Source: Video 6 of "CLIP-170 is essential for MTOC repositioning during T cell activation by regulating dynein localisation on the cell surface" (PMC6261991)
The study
The authors use live fluorescence imaging of Jurkat cells, a human T cell line, to study how the microtubule-organizing centre, microtubule plus-end proteins and the motor protein dynein behave when T cells are activated on antibody-coated glass.

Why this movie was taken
It is one of a set of two-colour movies comparing pairs of proteins at the cell surface touching the glass. The cell expresses dynein light chain (DLC)-mEGFP, reporting dynein, and CD3ζ-TagRFP-T, reporting the T cell receptor (TCR)/CD3 complex. It was stimulated on glass coated with anti-CD3ε and anti-CD28 antibodies; the methods give 20 min at 37 °C on the dish for live imaging. Both colours were captured simultaneously by TIRF, which shows only the region close to the glass. Panels from left: DLC (grey); CD3ζ (grey); merge (DLC green, CD3ζ red); enlargement of the boxed region. Scale bars 5 µm, and 2 µm in the enlargement. One frame per second; printed clock 0 to 29 s.

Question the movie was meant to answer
Where are dynein and TCR/CD3 clusters at the contact surface, do they overlap, and do they move?

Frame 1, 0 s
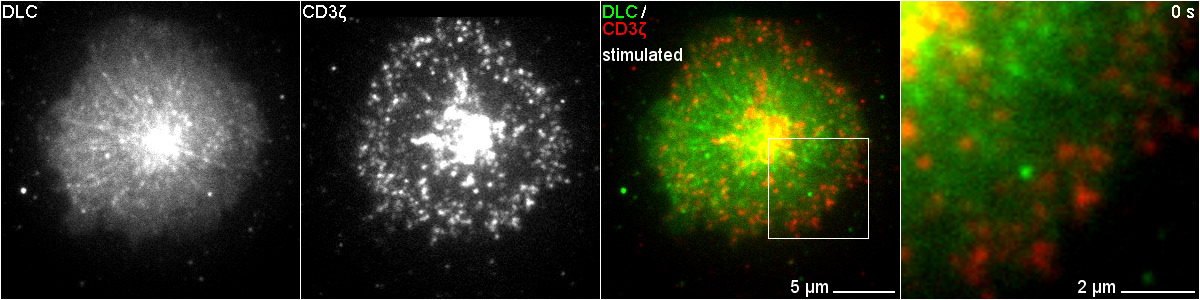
This Jurkat T cell has spread on antibody-coated glass that stands in for an antigen-presenting cell, so the contact zone is a model immune synapse. From other work, engaged TCR/CD3 complexes gather into signalling microclusters, which actin flow and dynein can carry inward. The microtubule-organizing centre (MTOC) moves up to the contact, probably pulled by dynein, a minus-end-directed motor anchored near the membrane. The movie asks whether dynein sits on the receptor clusters and moves with them.

The cell already looks activated and polarized. DLC is concentrated at one focus, with fine streaks radiating outward, which suggests dynein along microtubules converging on an MTOC docked close to the glass; no tubulin marker confirms this. DLC also fills the contact as a diffuse, grainy haze, which may include cytosolic protein or light chain not bound to dynein.

CD3ζ forms discrete microclusters, densest in an outer ring, and a large central mass with irregular arms. That mass may combine receptors gathered at the synapse centre with CD3ζ in endosomes around the MTOC. The two proteins overlap mainly there, although both signals are intense. In the enlargement, most peripheral CD3ζ clusters lack a matching DLC spot. One frame cannot show whether either moves.

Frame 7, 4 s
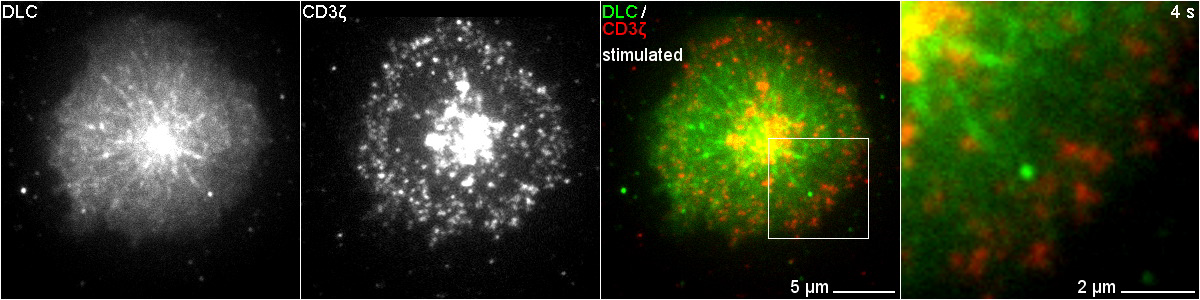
Dynein light chain is rearranging within seconds, while most peripheral receptor clusters hold still. In the enlargement, a short DLC streak brightens beside the central mass by 3 s and reaches slightly farther outward at 4 s. A second, longer streak appears by 2 s, pointing toward the periphery. Dynein may be riding growing microtubule plus ends, which it does in other cells, or DLC-decorated microtubules may be bending into the thin TIRF layer; these frames cannot separate the two.

The second streak ends beside a CD3ζ cluster, yet that cluster barely shifts, so proximity here brings no visible transport. The outer clusters also largely keep their places, probably because they are held on immobilized antibody. One bright DLC spot stays fixed, like similar spots outside the cell, so it may be material on the glass.

The central CD3ζ mass changes faster: its side arm shortens and its upper arm breaks into a separate spot. That favours mobile endosomal membrane contributing to this pool.

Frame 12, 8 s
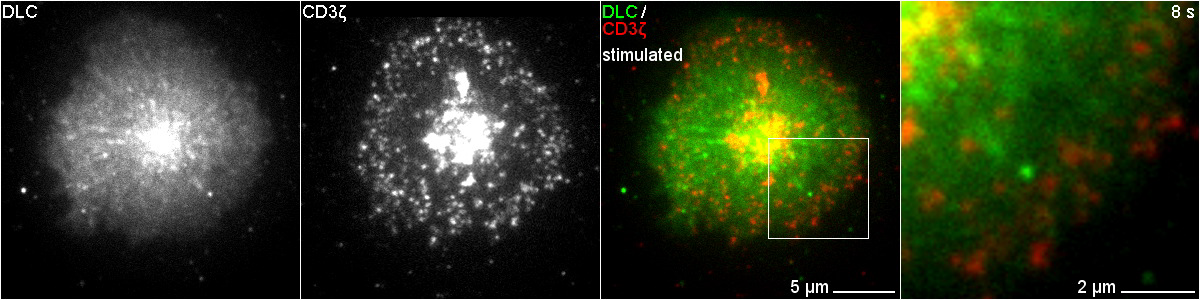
Dynein light chain is moving outward past receptor clusters without taking them along. The streak that ended beside a CD3ζ cluster at 4 s lies beyond it at 5 s, reaches farther toward the periphery at 6 s as it fades, and is lost by 7 s. That is roughly half a micrometre per second, and the cluster stays where it was. At 8 s another DLC streak appears along nearly the same path, perhaps following the same track.

Stepwise outward displacement favours DLC carried on growing microtubule plus ends or by kinesin over a microtubule simply dipping into the TIRF layer. Dynein's own stepping would carry it inward if the microtubules radiate from a central MTOC, as assumed. The streak by the central mass fades by 6 s, and fewer long DLC spokes are visible at 8 s.

Most outer CD3ζ clusters remain in place. Closer in, CD3ζ membrane seems to be joining: at 5 s a thin CD3ζ finger stands beside the body that separated from the central mass, at 6 s the two meet as an arch, and by 7 to 8 s they form one body, modestly brighter than before. Two endosomal tubules merging, or being drawn together, would explain this better than antibody-held receptors, though some of the gain could be membrane settling closer to the glass.

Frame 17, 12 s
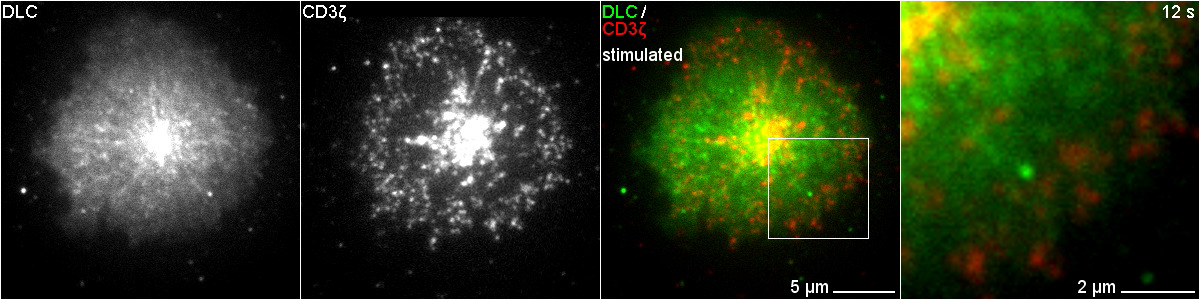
CD3ζ in the central pool is now being drawn outward in thin arms, which fits endosomal membrane being pulled along microtubules better than receptors bound to antibody. One arm grows from the mass by roughly 1.3 µm between 8 and 10 s, then thins and looks beaded by 12 s. On the far-edge side two finer CD3ζ lines appear in turn: one at 11 s ends on a peripheral CD3ζ spot, which then brightens, and a second at 12 s, about 3 µm long, reaches other spots of the outer zone. Meanwhile the body that brightened at 8 s shrinks and dims. Outward movement probably needs kinesin or a growing microtubule, though tubules settling into the TIRF layer could look similar.

The DLC streak seen at 8 s moves outward toward the stationary DLC spot by 10 s, fainter and somewhat slower than its predecessor. Another faint streak follows much the same path at 11 to 12 s, strengthening the case for a shared track. The two CD3ζ clusters flanking that path stay put. DLC spokes around the focus become clearer again, so their earlier loss was temporary.

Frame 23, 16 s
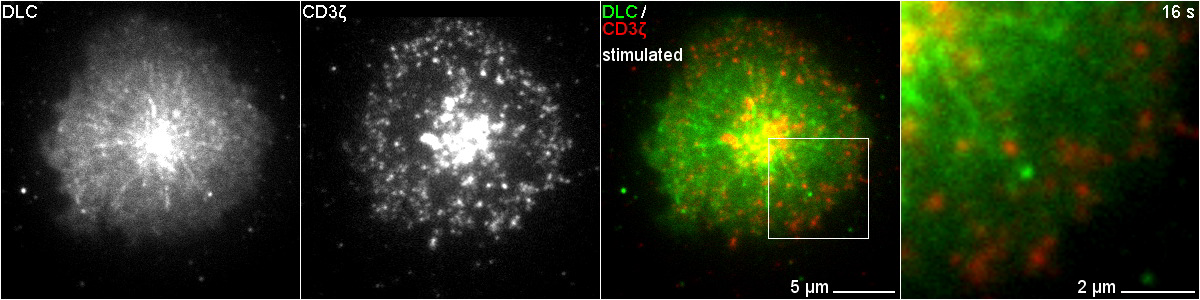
Not all CD3ζ outside the centre is immobile: beside the shared DLC path, a CD3ζ spot separates from one flanking cluster at 14 s and moves outward. It brightens by 16 s, having travelled just under a micrometre, while faint signal remains at the cluster's original site and the other flanking cluster stays put. This pattern suggests a CD3ζ-bearing vesicle leaving or passing the cluster, rather than the whole antibody-held cluster being hauled along. It carries no distinct DLC spot, and outward travel is opposite to dynein's expected direction, so kinesin is more likely, though no motor is identified.

DLC streaks recur on the path at 14 s. By 15 to 16 s a longer, curved DLC line reaches out from near the focus, probably along a bent microtubule, and radial spokes are clear elsewhere.

The central CD3ζ arm rounds into a compact body by 14 s. On the far-edge side the fine CD3ζ lines are gone by 13 s, and two bright, compact CD3ζ bodies now lie along their paths, one brightened at an existing spot and one new; both persist to 16 s. The tubules have probably pinched off or contracted into vesicles several micrometres from the centre, so CD3ζ membrane may be reaching the outer contact, although fusion with the surface is not shown.

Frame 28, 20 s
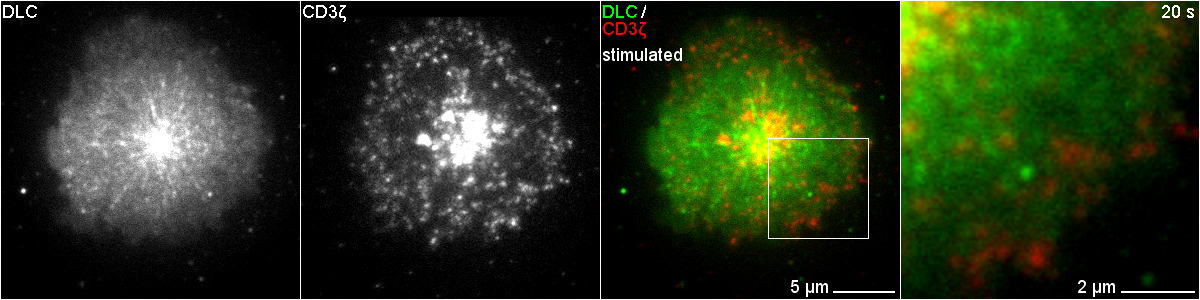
The CD3ζ vesicle that left the flanking cluster now stalls, suggesting short, interrupted transport rather than steady delivery to the edge. It shifts only slightly at 17 s, just inward of the fixed DLC spot. By 18 s a second CD3ζ spot has emerged from the same cluster along the same line, and by 19 s a thin CD3ζ bridge joins the two. At 20 s one dimmer spot remains, about 0.3 µm back toward the cluster. The bodies may have fused, or formed one stretched endosomal tubule that is recoiling. Dynein could pull it inward, but no distinct DLC spot accompanies it, and the step is small.

Faint CD3ζ persists at the original site and the other flanking cluster stays put, supporting membrane traffic past anchored receptors. The curved DLC line seems to advance toward the stalled spot at 17 s, then fades by 18 s without moving it.

Elsewhere the mobile CD3ζ pool also turns over. Of the two compact far-side bodies, one vanishes at 18 s and the other is lost as a dimmer spot appears about 0.7 µm away toward the centre, possibly the same vesicle moving back. Beside the central mass, thin CD3ζ tubules form a loop at 18 to 19 s and break up by 20 s. The DLC focus and spokes persist, so the presumed MTOC stays docked.

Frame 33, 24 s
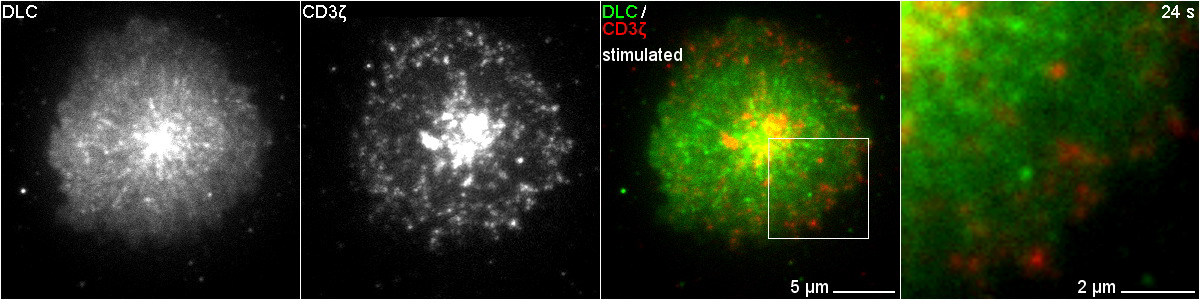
CD3ζ-bearing membrane now seems to be both arriving at the contact and retreating within it, without a visible dynein partner. In the enlargement, a barely visible CD3ζ spot in a sparse zone inside the outer ring at 20 s becomes clear at 21 s, brightens sharply by 22 s while shifting about 0.2 µm outward, then moves little and dims slightly by 24 s. A vesicle sinking toward the glass as it finishes a short outward run would explain this. No spreading halo suggests fusion with the plasma membrane, though one frame per second could miss it. Rapid receptor clustering in place is less likely but possible.

The stalled vesicle brightens at 21 s, then by 23 to 24 s moves back about half a micrometre toward its original cluster, fading and spreading. Inward travel is dynein's expected direction, but DLC forms no distinct spot there; tubule recoil or brightening of the residual cluster could also explain it. The other flanking cluster keeps its place but dims, more than bleaching of CD3ζ across the cell would account for, so its anchoring or membrane contact may not be permanent. Most outer clusters hold still, and the DLC focus persists.

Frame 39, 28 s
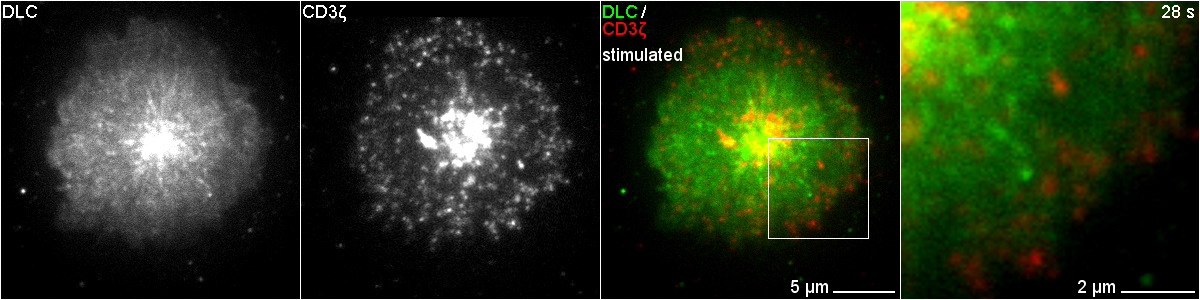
Dynein light chain is again moving outward without carrying receptor clusters. A short DLC streak appears between the focus and the fixed DLC spot at 26 s, brightens at 27 s, then fades as its leading end reaches about half a micrometre farther by 28 s. It heads toward the spot, apparently along the earlier shared track, which again fits growing microtubule ends or kinesin-driven transport. Repeated streaks aimed at this spot leave open that it is membrane-anchored dynein meeting microtubules rather than debris, but its position does not change.

The CD3ζ spot that brightened at 22 s elongates by 25 s, dims at 26 s, and looks two-lobed by 27 to 28 s as its centre shifts about 0.4 µm, mostly along the contact's circumference rather than toward or away from the DLC focus. A stretching, creeping endosome or two adjacent vesicles would explain this better than a receptor cluster held on antibody. The sideways direction does not fit simple transport along a radial microtubule, and no distinct DLC spot accompanies it.

The CD3ζ body beside the central mass rounds up, then elongates again by 28 s. Most outer clusters stay put, and the DLC focus persists.

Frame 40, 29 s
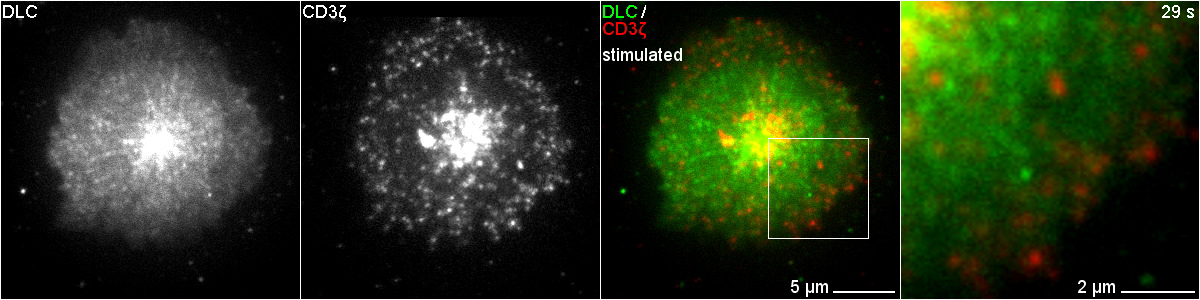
The DLC streak on the shared track is disappearing rather than carrying on outward: by 29 s only a faint line remains, ending just short of the fixed DLC spot, which neither moves nor visibly captures it. Dynein light chain may have come off a microtubule end, or the tip may have left the TIRF layer.

The two-lobed CD3ζ spot now reads as one slightly shorter oval at its shifted position, which favours a single deformable endosome over two separate vesicles. Nearer the central mass, a CD3ζ spot brightens as a DLC spot appears about 0.4 µm to its outer side. They are neighbours rather than overlapping, and one frame cannot show whether they are linked.

Over the 29 s, the DLC pattern around most of the contact shifts outward, at about 0.3 µm/s, with little sign of inward movement, while DLC stays focused at the presumed MTOC. The outer receptor clusters show no net inward drift: their typical shift over 10 s is under 0.1 µm. About one in five peripheral CD3ζ clusters coincides with a bright DLC grain, only slightly above the chance level of about one in seven. The movie therefore gives little sign of dynein hauling clusters inward at this stage, although dim or brief dynein binding, or earlier transport, could be missed.

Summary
This activated T cell appears to run two systems at its contact with the antibody-coated glass: receptor clusters held near the surface, and microtubule-linked traffic around a central hub. Dynein light chain (DLC) stays focused at one site with radial streaks from 0 to 29 s, probably marking an MTOC already docked close to the glass, although no tubulin marker confirms it. DLC streaks run outward along a shared path at 2–6, 8–12, 14 and 26–28 s, roughly 0.5 µm/s in the clearest run. This is not one special track: the DLC pattern shifts outward around most of the contact, at about 0.3 µm/s, probably on growing plus ends or by kinesin.

Outer CD3ζ clusters hold still, typically shifting under 0.1 µm in 10 s with no net inward drift, probably because antibody tethers them. The central CD3ζ pool keeps remodelling: a finger joins a separated body at 5–8 s, an arm extends by 10 s and rounds up by 14 s, and fine tubules reach toward the far edge at 11–12 s, leaving two compact bodies from 13 s that are lost at 18 s. One peripheral CD3ζ spot leaves a cluster at 14–16 s, stalls, then apparently retreats by 24 s; another brightens at 21–22 s, then shifts sideways by about 0.4 µm at 25–28 s. These fit endosomal membrane better than anchored receptors.

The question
Largely answered for this cell and moment. DLC concentrates at the central focus, in radial streaks and in a diffuse haze; CD3ζ forms an outer ring of clusters and a central mass. They overlap mainly at the centre (0–29 s), though their brightest points lie about 1 µm apart and intense signal from above the membrane may contribute, so shared location does not show binding. About one in five peripheral CD3ζ clusters coincides with a bright DLC grain, only slightly above chance (about one in seven). DLC moves outward past clusters that stay put; the few mobile CD3ζ spots (14–28 s) lack distinct DLC partners. The movie gives little sign of dynein hauling clusters, but 29 s of one cell, about 20 min into contact on immobile antibody, cannot exclude weak binding, slow movement or earlier transport. Dynein-driven inward transport of microclusters has been reported in other work (PMC4923147).

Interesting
1. DLC repeatedly runs outward, opposite to dynein's expected stepping. Dynein may be delivered to the periphery on plus ends: with EB1 and dynactin, purified dynein can follow growing ends (PMC5413349), and CLIP-170, a plus-end protein, shifts outward at a broadly similar pace (about 0.2–0.4 µm/s) in another stimulated cell of this study. Outward movement: sure; carrier: moderate, since light chain also binds many other proteins (PMC9481538). Image DLC with EB1 and dynein heavy chain or intermediate chain, then disrupt plus-end binding or kinesin.

2. CD3ζ seems to occupy both anchored clusters and mobile membrane, including tubules that leave compact bodies several micrometres from the centre (11–17 s). This could be receptor recycling or delivery; TCRζ enters a mobile endocytic network in activated Jurkat cells (PMC5913236). Different mobility: sure; endosomal identity: moderate; fusion: low. Label surface TCR separately, add Rab11 or a pH-sensitive CD3ζ tag, and image faster.

3. Several DLC streaks head toward one fixed DLC spot without visible capture. It could be a membrane site that meets microtubules, but it dims by nearly half over the movie, as do some spots on the glass outside the cell while others stay constant, so debris remains plausible; low confidence. Image tubulin and a membrane marker, bleach the spot to test turnover, and check the glass after removing the cell.

